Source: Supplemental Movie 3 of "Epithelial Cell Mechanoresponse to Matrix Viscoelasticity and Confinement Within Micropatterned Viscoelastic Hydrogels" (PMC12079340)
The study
The authors make polyacrylamide hydrogels whose stiffness and stress relaxation can be set independently, chosen to mimic stages of breast tumour progression, and test how single human breast epithelial cells (MCF-10A) spread, adhere and migrate on them, with or without confinement to narrow fibronectin lines.

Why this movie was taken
It is one of four movies of unconfined cells, one per gel type (soft or stiff, elastic or viscoelastic). This one is listed as the soft elastic gel (Young's modulus about 0.3 kPa); the frames themselves do not name the gel. The gel is evenly coated with fibronectin. Cells were plated sparsely, left to adhere for 24 h and treated with mitomycin C for 1 h to stop division before filming. Single panel, transmitted light (DIC), grey, with no fluorescent marker. One frame every 3 min for 15 h; printed clock in hh:mm. Scale bar 100 µm.

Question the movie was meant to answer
What shape do individual cells have on this gel, and how, if at all, do they move over 15 h?

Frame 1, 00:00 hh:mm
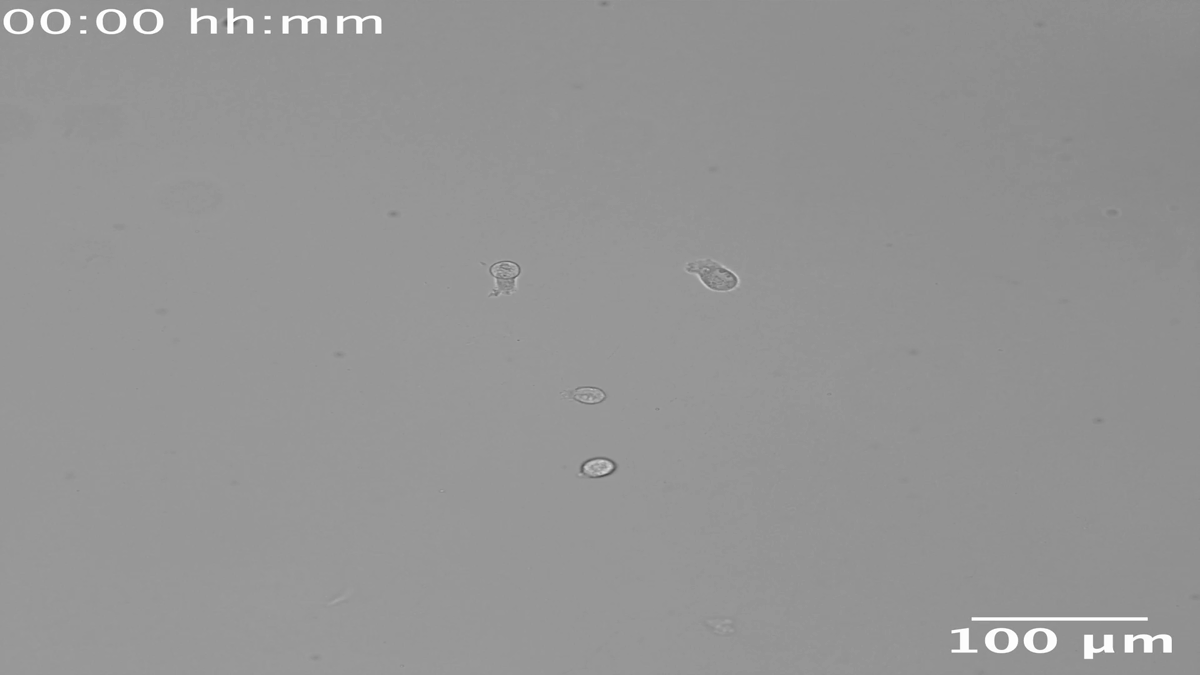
These MCF-10A cells, non-tumorigenic human breast epithelial cells, are barely spread on the gel even after 24 h, although each is attached or at least resting there. Such cells normally grip fibronectin through integrins, which couple via talin and vinculin to actin. Arp2/3-driven actin polymerisation pushes the edge outward while myosin II pulls on the adhesions. On stiff substrates the resisting load matures adhesions and stabilises spreading. A gel of about 0.3 kPa, if this is the soft elastic one, yields under small forces, so the clutch probably builds little tension and adhesions stay small and short-lived. Because the gel is elastic, it should spring back rather than relax and remodel. With division blocked and neighbours far apart, the movie tests what shape and movement a lone cell manages.

The four main cells have compact bodies roughly 20 µm across, but they are not all passive. The two upper cells each extend one ruffled, irregular protrusion from a rounded body, suggesting local actin assembly and a front-rear asymmetry. A third has only a faint small protrusion. The lowest is bright-edged and nearly smooth, so probably the most rounded and least adherent. The image looks stretched sideways, so ovalness is unreliable. One frame cannot show whether protrusions lead movement, trail it or are blebs.

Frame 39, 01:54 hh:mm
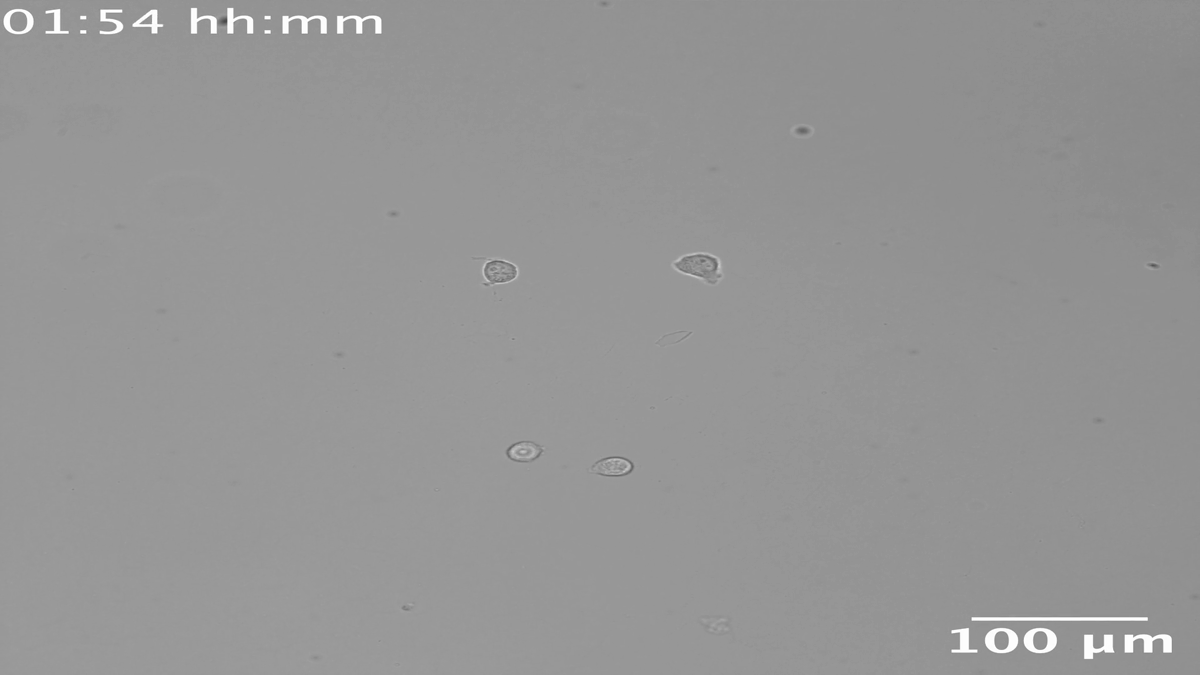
The cells are moving without spreading, and the roundness noted earlier does not mean inactivity. The third cell, still compact, travels roughly 70 µm net in two stages, first toward its faint protrusion, then turning with small ruffles on the new leading side, before nearly stopping. That order favours weakly adhesive crawling driven by local actin assembly, though rolling or drift is not excluded; uniform flow would have carried its neighbours along too.

The upper-left cell shows why movement does not add up. By 00:39 it is stretched into a spindle about 55 µm long between two tips, but by 00:57 it has rounded up about 25 µm from its start, leaving thin strands, probably retraction fibres; it then returns to within about 5 µm of where it began. Probably myosin contraction outpulls adhesions that never mature. The upper-right cell shifts toward its original protrusion, then stays wedge-shaped with an intermittent tail, while the lowest, still rounded cell makes only small excursions. Polarity therefore forms but seldom persists.

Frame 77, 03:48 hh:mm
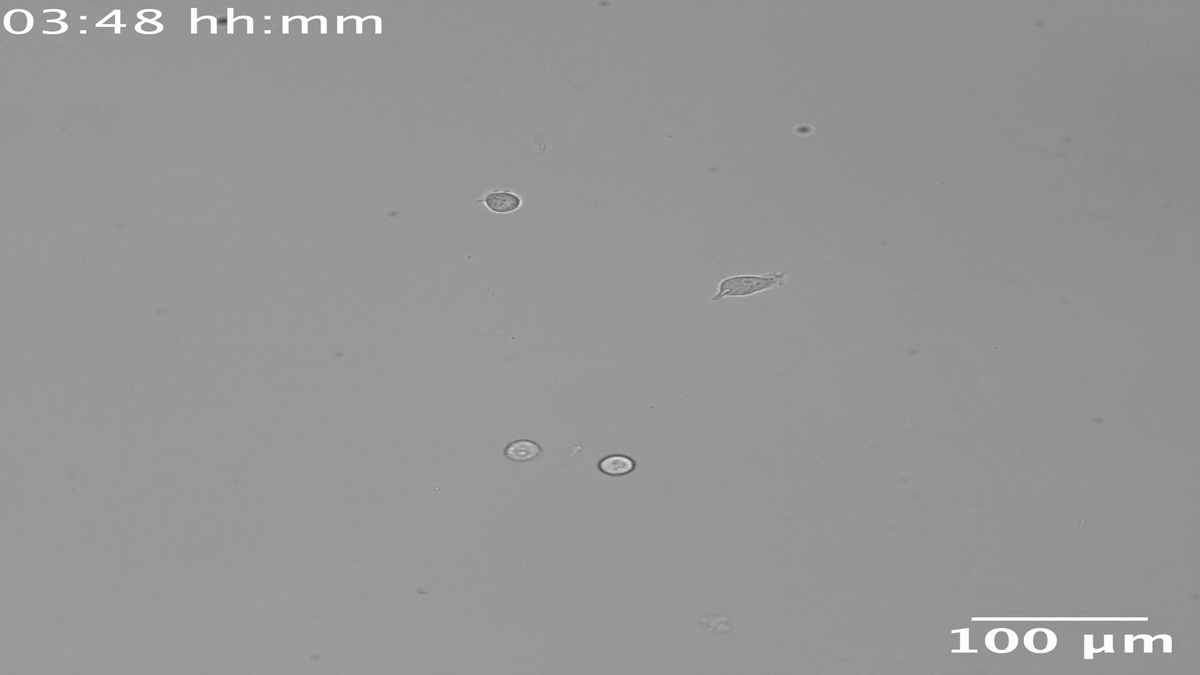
The two upper cells now turn repeated bursts of protrusion into net travel, still without spreading. The upper-left cell stretches out a ruffled tip by 02:12, then rounds up displaced toward it at 02:33. It keeps moving away from the lower pair, about 70 µm in all, while its ruffles shift around the edge. This amends my earlier view that its movement does not add up: each polarised shape is brief, but direction can outlast it.

The upper-right cell moves roughly 30 µm by changing shape. It compacts at 02:33, then holds a trailing corner until about 03:24. By 03:48 it has become a spindle with a ruffled front and narrow tail. Probably actin extends the front while myosin pulls on a rear adhesion slow to release.

The lower-right cell backs away from its ruffled edge and by 02:39 leaves a small remnant on the gel, so even this round cell grips locally. It looks round by 02:51 but keeps putting out short protrusions until about 03:39; only from 03:45 is it smooth and evenly round. It makes only short excursions, while its left neighbour stays put. Neighbours moving differently argues against flow.

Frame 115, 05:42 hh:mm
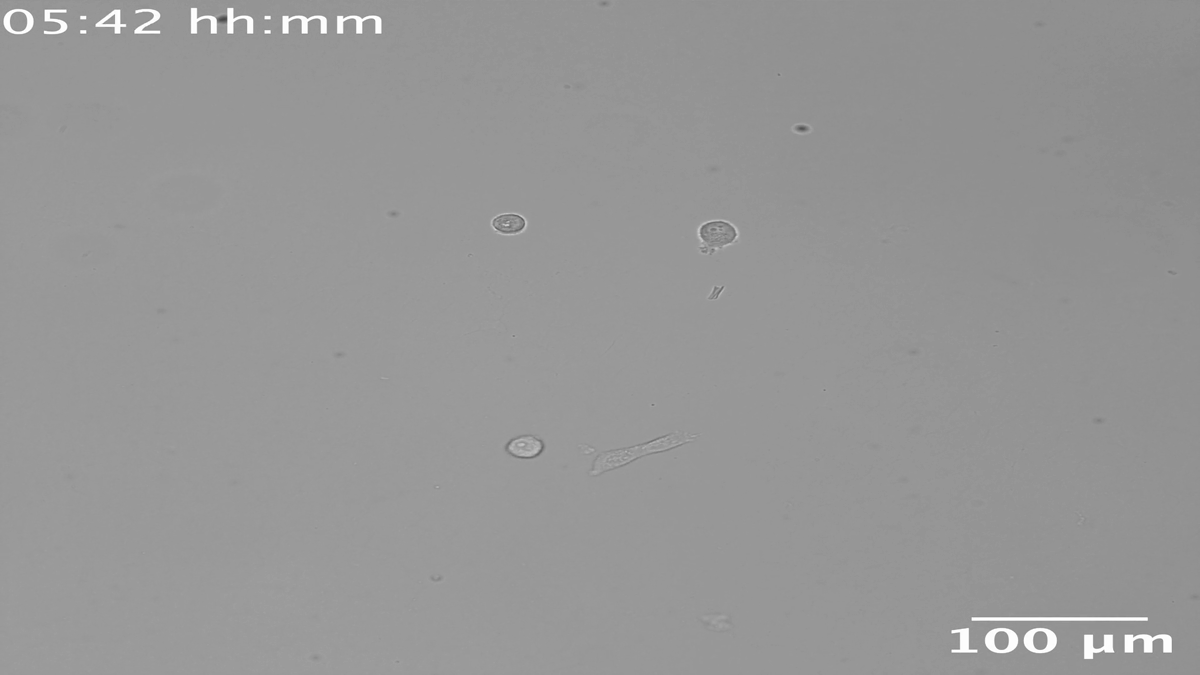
The lower-right cell divides: smooth and round since 03:45, it shows a pale band across its middle at 04:00-04:06, probably the metaphase plate, elongates at right angles to the band at 04:09 and is cleaved in two at 04:12. That half hour of evenly round shape was probably mitotic rounding, not simply weak adhesion. Mitomycin C crosslinks DNA and thins out active replication forks, but cells can go on replicating for hours after a 1 h dose (PMC4278321), so this one may have been late in S phase or G2 when treated. The daughters then flatten and elongate end to end, reaching about 75 µm by 05:42, perhaps still joined by a midbody. At 05:09-05:15 the left one's edge runs over the remnant its mother left and shifts it about 5 µm before withdrawing. Spreading is thus possible here, and compactness is not dictated by the gel alone.

The upper-right cell draws its tail into a thin tether that parts at 04:09, leaving a fragment behind. That rear adhesion evidently outlasted the tether, so not all adhesions are weak. The cell shortens and carries on about 50 µm from its 03:48 position until 04:39, then ruffles on the opposite side and reverses roughly 50 µm, while the fixed fragment argues against drift. The upper-left cell quietens after a shift of about 20 µm; the lower-left stays put.

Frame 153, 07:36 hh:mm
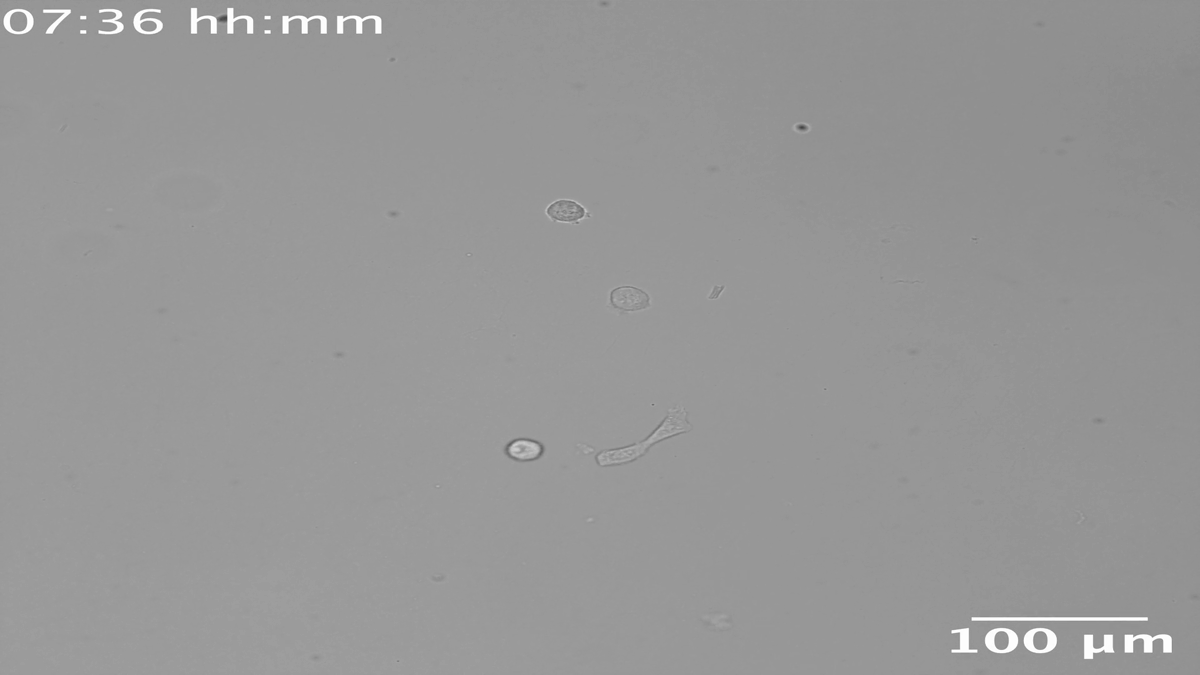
Ruffles now predict where the two upper cells go, which strengthens the case for actin-driven crawling. The upper-right cell already carried small ruffles facing its stranded fragment at 05:42. It elongates behind them at 06:00, reverses again, and passes the fixed fragment toward the lower cells, covering roughly 80 µm while its ruffles stay mostly on the leading side. Its halo fades, but its outline shrinks rather than enlarges, and the fragment loses contrast too, so this may be a focus change and is not evidence of flattening. The upper-left cell stays nearly still until about 06:21, then extends a ruffled tip toward its neighbour, moves about 35 µm behind it and is compact again by 07:36. The cells converge, but this could be chance.

The daughters remain elongated and joined. Between 06:57 and 07:36 the right one fans out a ruffled front and turns away, while their junction narrows to a neck. Probably opposing traction is stretching this link, but they have not separated. The lower-left cell stays smooth, round and stationary, with no division visible.

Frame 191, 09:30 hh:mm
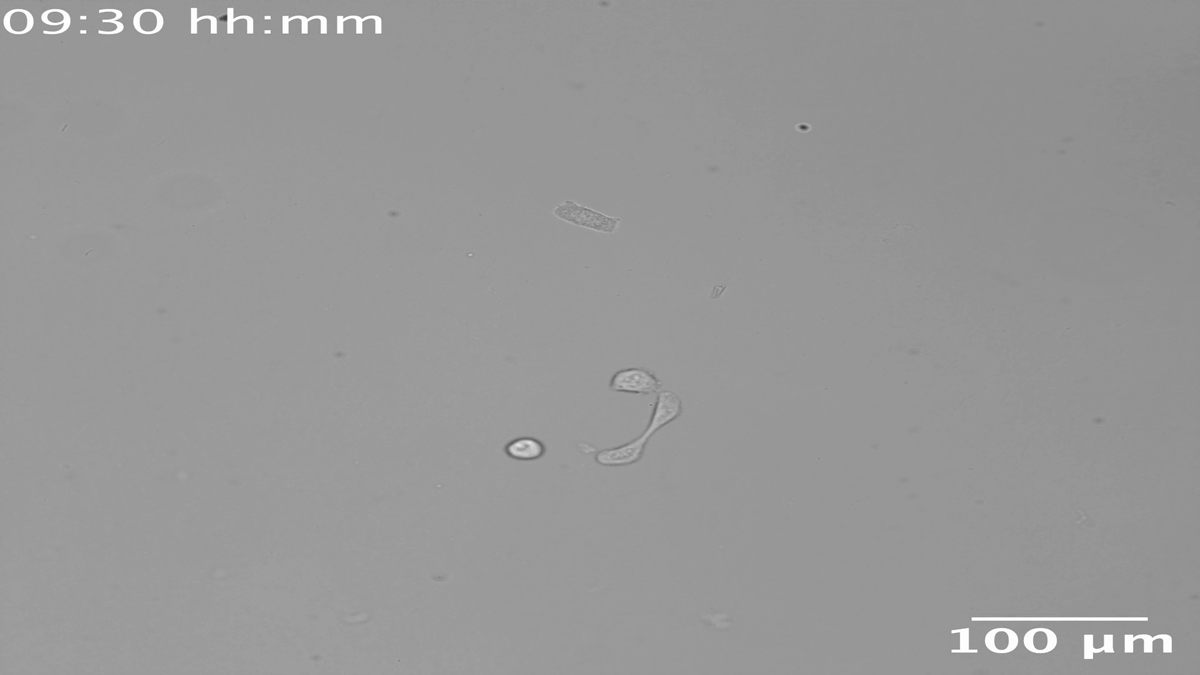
The upper-right cell crawls all the way to the daughter pair, making the first contact between separate cells here. It covers roughly 75 µm while staying compact. Its ruffles first shift around the edge, then face the pair by 08:33-08:51. The approach becomes mutual: from 09:03 the right daughter extends a ruffled tip toward the visitor, which is itself a wedge ruffling toward the daughter at 09:12. A thin process joins them at 09:15, and by 09:24 the two abut. Chance could explain the meeting; soft gels can also transmit a neighbour's traction, but nothing here tests that. Whether cadherin junctions form is not visible.

The upper-left cell polarises both ways at once: opposing tips draw it into a spindle about 60 µm long by 08:33. The thin one retracts by 09:12, leaving a dim, blunt-ended body shifted only about 10 µm. Opposing protrusions probably cancel. It did not follow its neighbour, so their earlier convergence was probably chance.

The daughters bow into an arc but remain linked by a thin neck, while the lower-left cell stays round and stationary.

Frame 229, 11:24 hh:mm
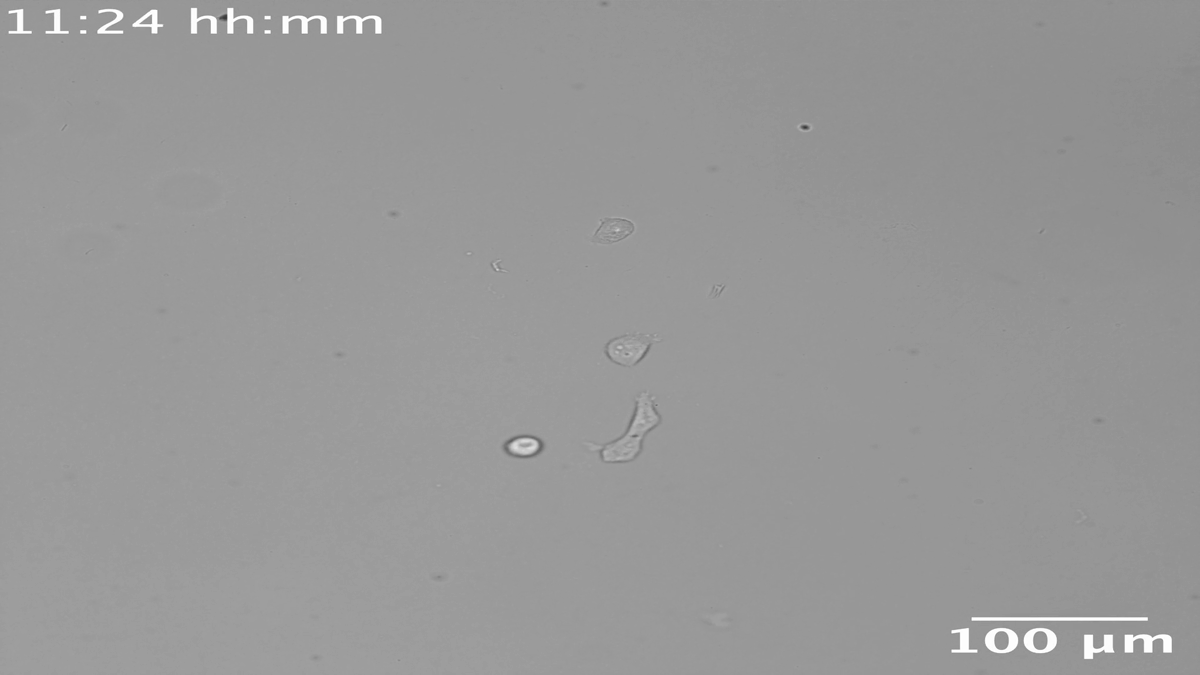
The visiting cell first adheres to the right daughter, then crawls away, so their contact was a mechanical link rather than mere proximity. It stays abutting until 09:48. By 10:09 ruffles form on its far side and the daughter is bent at the contact. By 10:27 the visitor is elongated away from the pair, its tail drawn into a thin neck that holds until at least 10:45. By 11:06 the link has parted and the visitor has shortened, with small ruffles still on its far side. Probably early E-cadherin contacts carried this tension until actomyosin pull exceeded them. Repolarising away resembles contact inhibition of locomotion, but this cell has reversed without contact before.

The daughters draw together as their neck shortens and thickens, so their link outlasts the visitor's. The right one then ruffles toward the space it left. The upper-left cell holds its spindle until 10:27, then retracts its left end and compacts about 20 µm along. The lower-left cell stays round and stationary.

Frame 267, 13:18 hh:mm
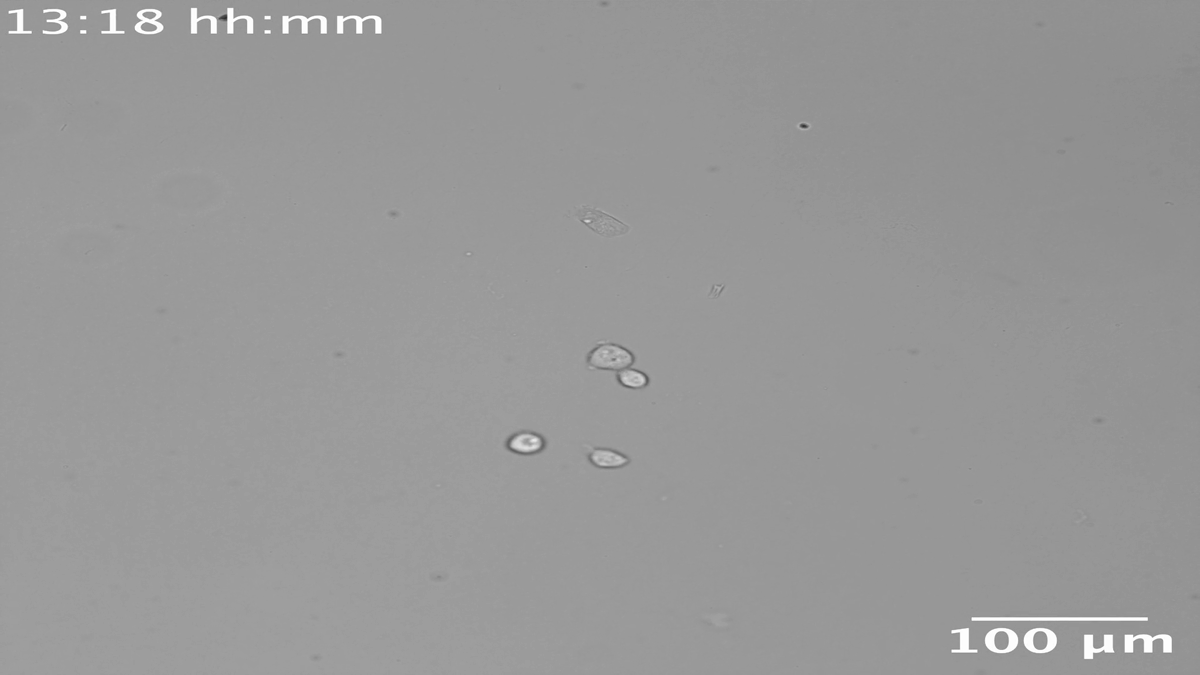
The right daughter swaps partners, leaving its sister for the visiting cell, so an adhesive contact can form again after breaking. By 11:42 the pair is drawn out straight toward the visitor. At 12:15 both sides put out a thin process, and by 12:21 these bridge the gap. The visitor then shortens toward the daughter and is round beside it by 12:39. This return weakens the contact-inhibition reading of its earlier departure.

Between 12:57 and 13:00 the daughters part, nearly nine hours after dividing. A gap of roughly 50 µm opens within that single 3 min step, and both compact, the right one against the visitor and the left near its old place. So abrupt a recoil indicates that the link was under tension, probably stored by actomyosin. Rupture of the thinned neck, late abscission at a midbody or failure of a cell-cell junction could each explain it. Their elongation thus depended partly on being anchored to each other, rather than on stable spreading on the gel.

The upper-left cell becomes fainter and more elongated, with an outline only about a fifth larger; it may be flattening, but focus also affects its contrast. It shifts only slightly. The lower-left stays round and nearly stationary.

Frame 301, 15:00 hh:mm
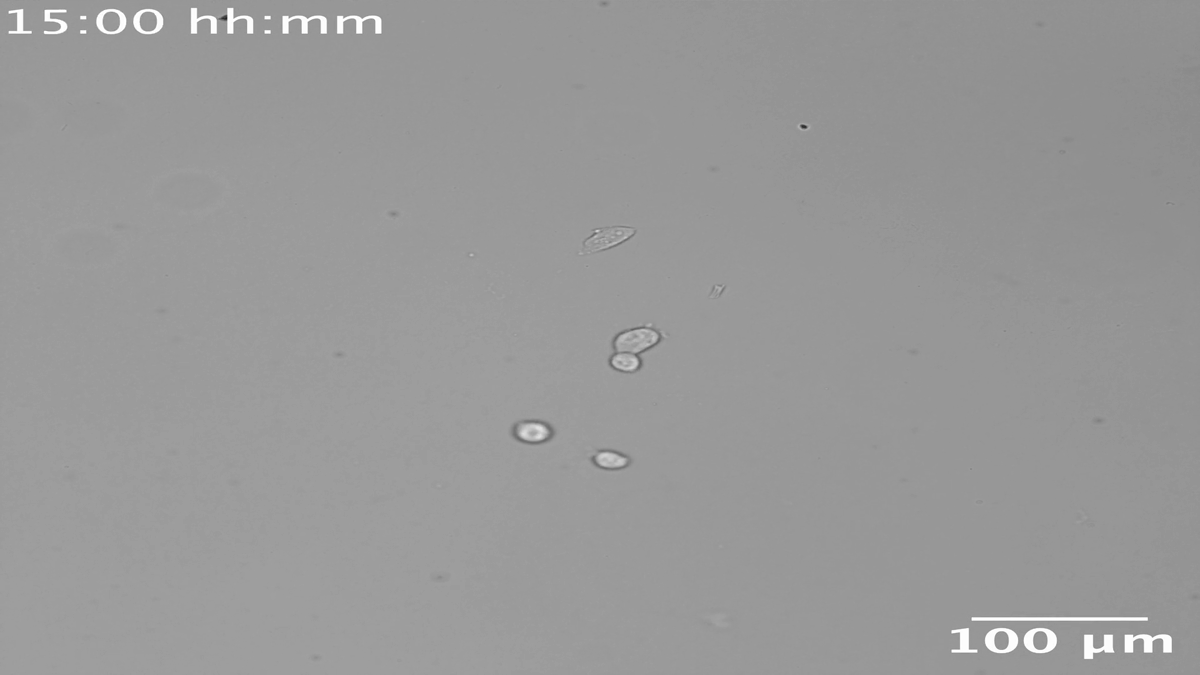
The visiting cell repolarises again but this time keeps its partner, so their contact now survives the kind of shift that broke it near 11:00. Its ruffles point toward the lower-left cell at 13:36 and by 13:51-14:09 have moved to the side away from the pair's old position. It then elongates and shifts roughly 20 µm that way, while the small daughter swings round to its rear flank and moves with it. Probably the ruffled cell tows a weakly anchored partner through cell-cell adhesion, though the daughter may crawl too.

The upper-left cell stays thin and low in contrast, shortens by 14:09, then re-elongates along a different axis, moving less than 20 µm. What looks like a small process on the left daughter is mostly the remnant stuck to the gel since before the division: the daughter draws clear of it at 13:39-13:57, then moves back against it, and the remnant shrinks from view by 15:00, perhaps covered or taken up. The lower-left cell remains round and shifts about 12 µm, and the upper-right cell's stranded fragment holds.

Over 15 h, these cells are mostly compact, with transient polarity and intermittent, often reversing movement; sustained spreading is rare.

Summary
These MCF-10A cells keep forming polarity but rarely keep it. Probably actin pushes out ruffles while myosin pulls against adhesions that a soft gel lets mature poorly; no molecule is labelled here. The third cell travelled about 70 µm before 01:54, then stayed round and almost stationary. The two upper cells alternated between compact and spindle shapes. The upper-right one left an adherent fragment at 04:09, reversed after 04:39, and reversed again after 05:42. The lowest cell left a remnant at 02:39, was evenly round from 03:45 and divided at 04:12. Its daughters stretched end to end, joined, until they parted between 12:57 and 13:00, when both recoiled and compacted, so their elongation partly depended on anchorage to each other. The upper-right cell touched the right daughter at 09:15, broke away at 11:00, re-joined it at 12:21 and was still attached at 15:00. The upper-left cell became thin and elongated late, moving little. Neighbours' independent paths and the fixed fragment argue against drift.

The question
The movie answers this partly. The frames are stretched sideways about 1.8-fold: the metaphase cell and the printed colon both measure nearly twice as wide as tall, so the apparent ovals are mostly round cells. Single cells are mostly compact, about 20-25 µm across (00:00, 03:48, 07:36), with brief spindles of about 45-65 µm or wedges and small ruffles (00:39, 08:33). They do move, by intermittent, ruffle-led crawling in bouts of roughly 20-80 µm with pauses and reversals, and they differ widely: the lower-left cell hardly moves after 01:54 apart from about 12 µm at the end, while the upper two wander for much of the time. Division and contact mean that later shapes of the daughters and visitor are not purely single-cell behaviour. Four starting cells cannot attribute this to softness or elasticity. The sister movies urge caution: most cells on the stiff elastic gel are also compact and mobile, though some spread broad fronts, and those on the stiff viscoelastic gel barely move in 15 h.

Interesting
1. One cell divided despite mitomycin C (04:12), and its daughters stayed linked for nearly nine hours before a sudden recoil. It may have passed much of S phase before treatment; cells can keep replicating for hours after a 1 h dose (PMC4278321). A cell in the soft viscoelastic movie also divides, and its daughters pull apart after about two hours, so escape is not unique to this gel. In HeLa cells high tension on the bridge inhibits abscission (PMC9730121), so sustained pulling, or DNA damage, might explain the delay. The division is certain, the causes speculative. Test with a FUCCI reporter, midbody and E-cadherin markers, and untreated controls on soft and stiff gels.

2. The visiting cell bound the right daughter, broke away, re-bound it and later shifted with it (09:15-15:00). Cell-cell adhesion may rival matrix adhesion here. I am confident of a mechanical link, less so of cadherin or towing. Test with labelled E-cadherin, blocking antibody or calcium removal, and traction force microscopy.

3. The fragment left at 04:09 stayed within a few µm to 15:00, so some adhesion outlasted the cell's tether; the dividing cell's remnant (02:39) was instead shifted slightly by a daughter at 05:09-05:15. They might mark locally strong adhesion or membrane caught on dense fibronectin. Their persistence is clear, their nature unknown. Test with paxillin, membrane and fibronectin labels.

